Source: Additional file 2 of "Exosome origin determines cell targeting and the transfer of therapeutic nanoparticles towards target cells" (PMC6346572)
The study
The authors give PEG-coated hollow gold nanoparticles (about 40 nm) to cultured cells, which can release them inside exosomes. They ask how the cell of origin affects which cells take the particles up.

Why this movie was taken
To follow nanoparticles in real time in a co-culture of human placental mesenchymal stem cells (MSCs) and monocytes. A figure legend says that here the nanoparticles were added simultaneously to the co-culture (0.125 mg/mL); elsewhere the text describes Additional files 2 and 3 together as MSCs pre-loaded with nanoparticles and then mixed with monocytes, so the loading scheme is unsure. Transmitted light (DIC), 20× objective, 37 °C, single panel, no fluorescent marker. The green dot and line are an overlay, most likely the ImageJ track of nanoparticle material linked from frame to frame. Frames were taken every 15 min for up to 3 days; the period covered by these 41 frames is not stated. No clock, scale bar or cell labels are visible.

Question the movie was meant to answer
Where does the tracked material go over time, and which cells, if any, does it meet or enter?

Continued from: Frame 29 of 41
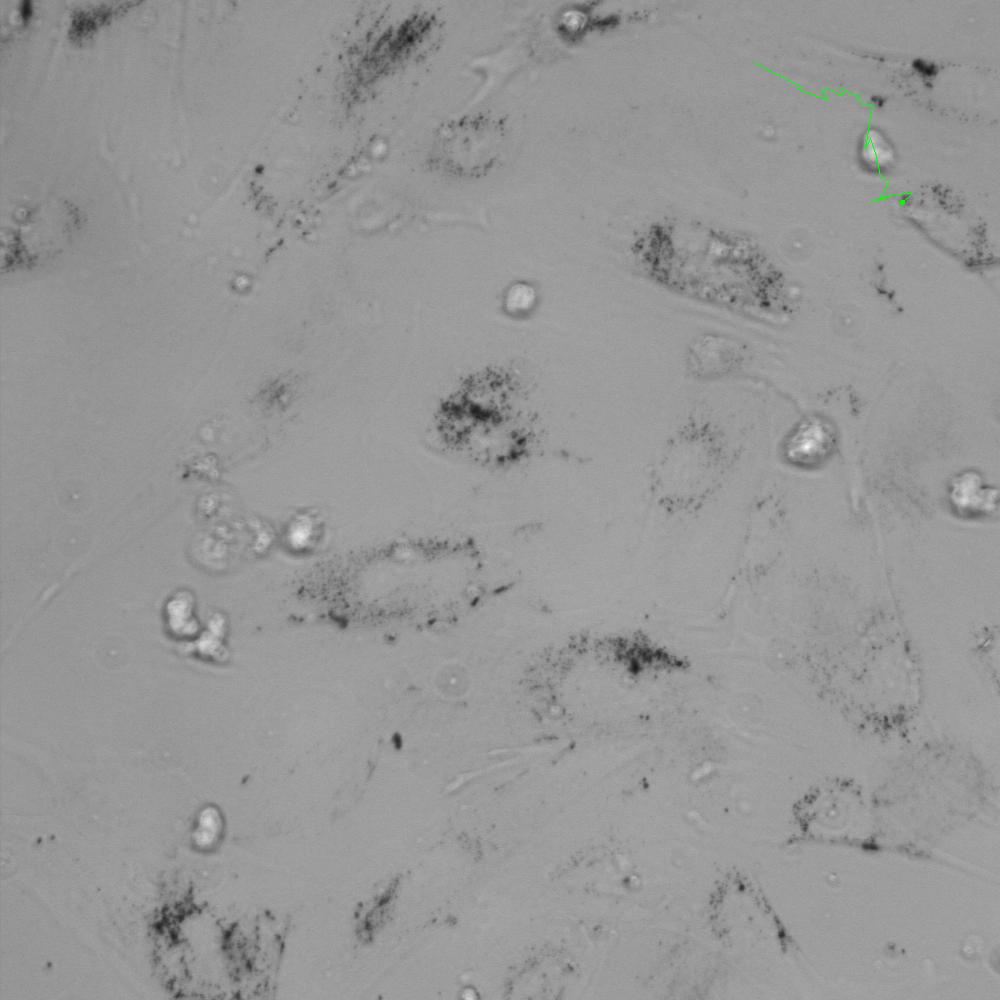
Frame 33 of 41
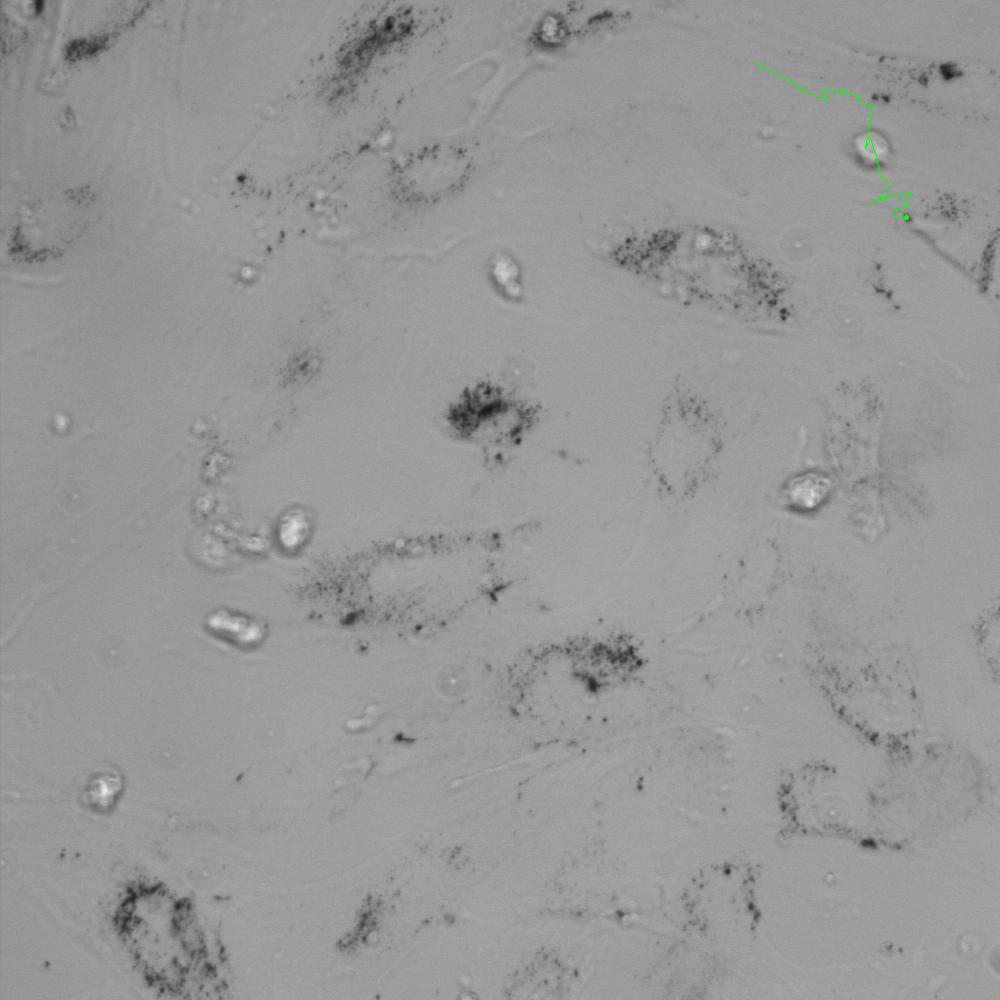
The tracked material stays with the second MSC rather than passing to a monocyte. It swings slightly outward around frame 31, then settles at the tapered end of that cell's margin. Over the interval the margin and nearest granules shift the same way by a roughly similar distance, while loose granules close by stay put, so general drift is not the cause. Cargo held on the membrane or just inside it fits best, but DIC cannot choose between these.

The monocyte on the earlier route lunges toward the material in frame 30, retreats, stretches in frame 32 and rounds up again. It shows no visible pickup, and the other dark granule also stays behind.

The finely grained cell crawls past the large rounded cell that had left a gold-rich MSC, and spreads beside or over a lightly loaded cell, so their granules can no longer be assigned. The paired monocytes separate by frame 30. In the central MSC, gold gathers more tightly on one side of the probable nucleus while its total darkness stays about the same, suggesting endosomes redistribute as the cell contracts, not that it loses cargo.

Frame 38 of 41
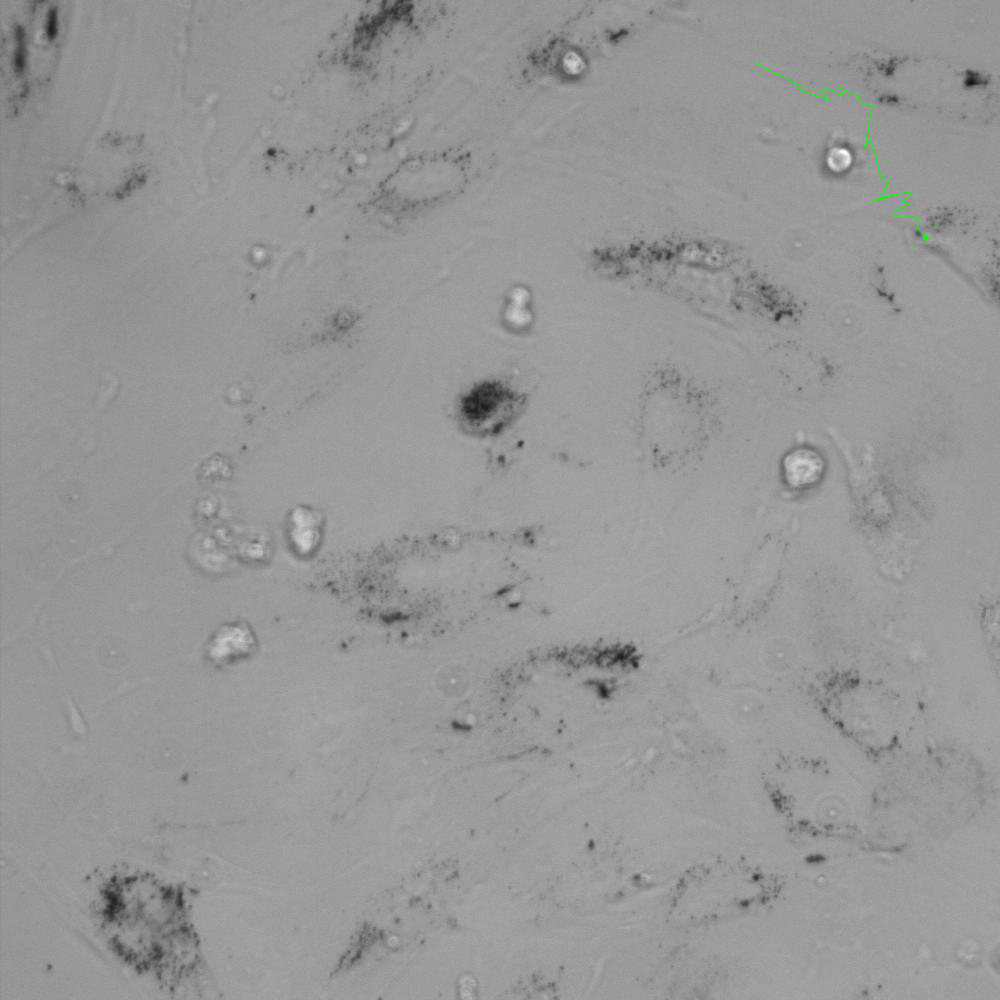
The tracked material still travels with the second MSC as that cell draws in its tapered end. The material and the margin retract the same way by about the same distance while loose granules nearby stay put, so the cell is probably towing its cargo. Attachment is well supported; entry is still not shown. The monocyte on the earlier route crawls away, showing no visible gold.

A second handover starts between the two daughter MSCs. One daughter's dense gold clump sits on its trailing edge until frame 35, when a thin bright process reaches it. From frame 36 the clump slides off toward its sister and is more than halfway there by frame 38, with no monocyte touching it. Elsewhere a free dark body, motionless until about frame 32, stretches and is drawn to the edge of a gold-rich MSC that is packing its granules into a tight band, again probably by a thin MSC process.

The central MSC has contracted into a smooth-edged, gold-packed body, leaving its trailing granules behind. It lacks the dark refractile rim of the cell that divided earlier, so detachment or injury is at least as likely as mitotic rounding.

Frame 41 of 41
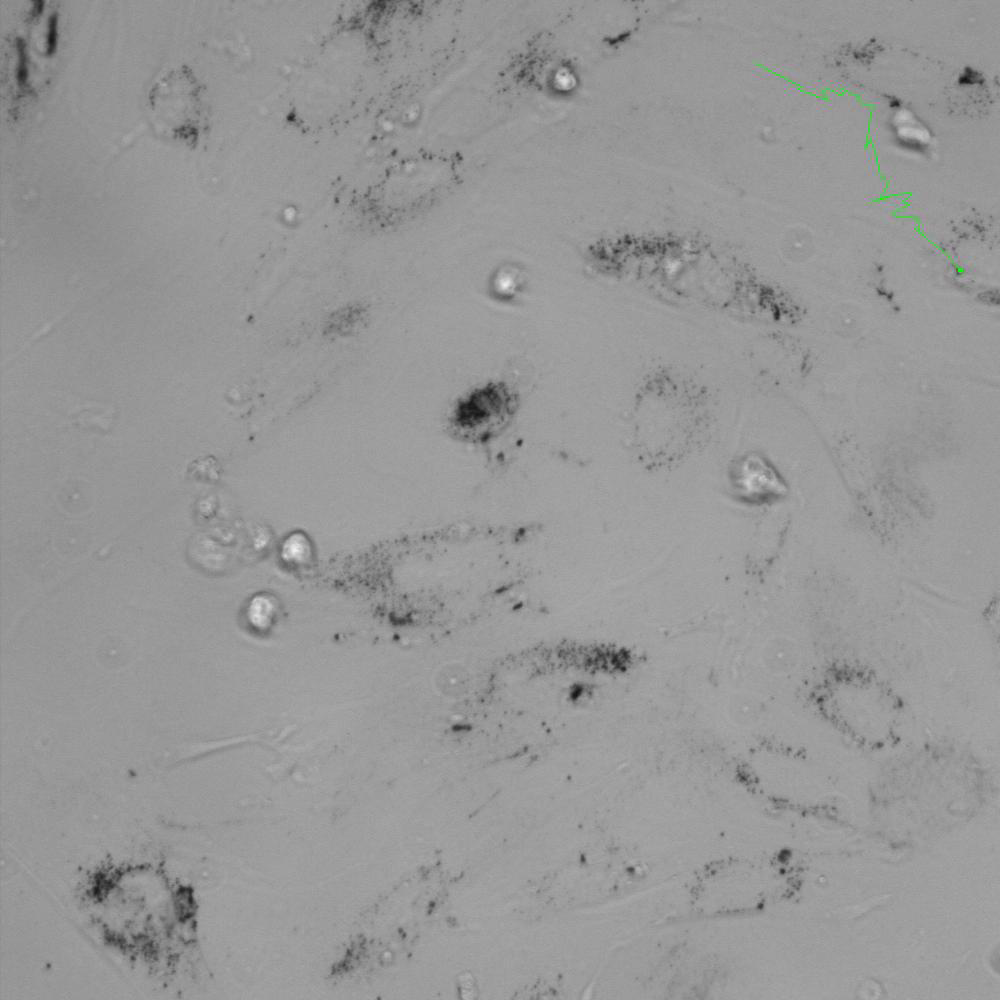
The tracked gold ends the movie at the drawn-in tapered end of the second MSC, beside its outer granules and close to the clear oval that is probably the nucleus. It advances in every frame, slowly to frame 39, then in two quicker steps as the tapered end draws up. It moves further than the neighbouring granules, so it is gaining on the cell body as well as being towed. Loose granules outside stay put, so the cell is moving its cargo. Endocytosis followed by endosome transport toward the nucleus would fit, but gold on the overlying membrane could look the same.

The monocyte reported as leaving turns back, crosses the old path and presses against a dark granule near the first host by frame 41, with no visible engulfment. Elsewhere, the daughter MSC's clump reaches its sister's advancing granule field by frame 40 and rests at its edge in frame 41, still trailing a fine thread back toward the cell it left. No rounded cell touches it, though entry is again not shown. The central MSC stays compact, undivided.

Overall, the movie favours MSC-to-MSC passage along thin processes over delivery to monocytes. Exosomes are unresolved here, so this passage neither shows nor excludes them.

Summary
Placental MSCs act as the gold store in this co-culture. They hold dark granules, probably gold-filled endosomes or aggregates, around their presumed nuclei from frame 1, while monocyte-like cells crawl among them making brief contacts. If frames are consecutive at 15 min, the movie spans about 10 h.

The tracked gold first moves along with one gold-bearing MSC (frames 1-15, 0-3.5 h), largely carried by that cell's own migration. A monocyte meets it around frames 6-9 (1.25-2 h) and leaves without visibly taking it. In frame 16 (3.75 h) the gold is drawn out from its first host as a thin streak, then gathers up and nears a second MSC by frame 20 (4.75 h). It stalls there by frame 25 (6 h), then moves with that cell's retracting margin and lies at its tapered end, beside its outer granules, at frame 41 (10 h). Another MSC rounds up, divides (frames 5-11) and shares its gold between daughters; one daughter's gold clump later crosses to its sister (frames 36-41). Most MSCs migrate and rearrange their gold without obvious bulk loss.

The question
The movie answers this partly. The tracked material appears to pass from one MSC to another: it leaves the first at frames 15-17, reaches the second by frames 20-25 and shifts with it to frame 41. It meets a monocyte in frames 6-9, but no monocyte visibly carries it away. Association with the second MSC is well supported; entry is not, because DIC cannot separate gold inside the cell from gold on its membrane. A streak of dark material spans the sideways step, so a tracker switch there is unlikely, though not excluded. Exosomes are unresolved, cell identities are inferred from shape, and one track cannot establish a general preference.

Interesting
1. A large gold clump leaves one daughter MSC's trailing edge at frame 36 and reaches its sister's granule field by frame 40, trailing a fine thread and untouched by any rounded cell. The central MSC also leaves granules behind as it contracts, and a long-still free body is drawn to another MSC from about frame 33. Thin processes and retraction fibres may thus hand gold between MSCs in pieces far larger than exosomes. Migrating cells elsewhere shed vesicles called migrasomes on retraction fibres, and neighbours can take them up (PMC9023195). The movements are clear; the carrier and entry are not. Membrane, tetraspanin-4 and CD63 labels would separate these routes.

2. The edge MSC is flat to frame 4, rounded in frames 5-8, cleaved at frame 9 and two cells by frames 10-11, about an hour in all. Its daughters then carry similar visible gold, although other studies often report unequal nanoparticle inheritance (PMC7671523). Division therefore dilutes each cell's load without any transfer. I am confident of the division, less so of the equal share, since darkness saturates in dense clumps. Measuring gold per daughter over many divisions would test it.

3. Monocytes repeatedly touch gold-rich MSCs and free granules, yet show no visible pickup. They may ignore this cargo, perhaps because of its PEG coat or MSC-derived membrane, or carry loads too small to see. I am confident of the contacts, not of absent uptake. Sorting the cells and measuring gold by ICP-MS, with electron microscopy, would decide.

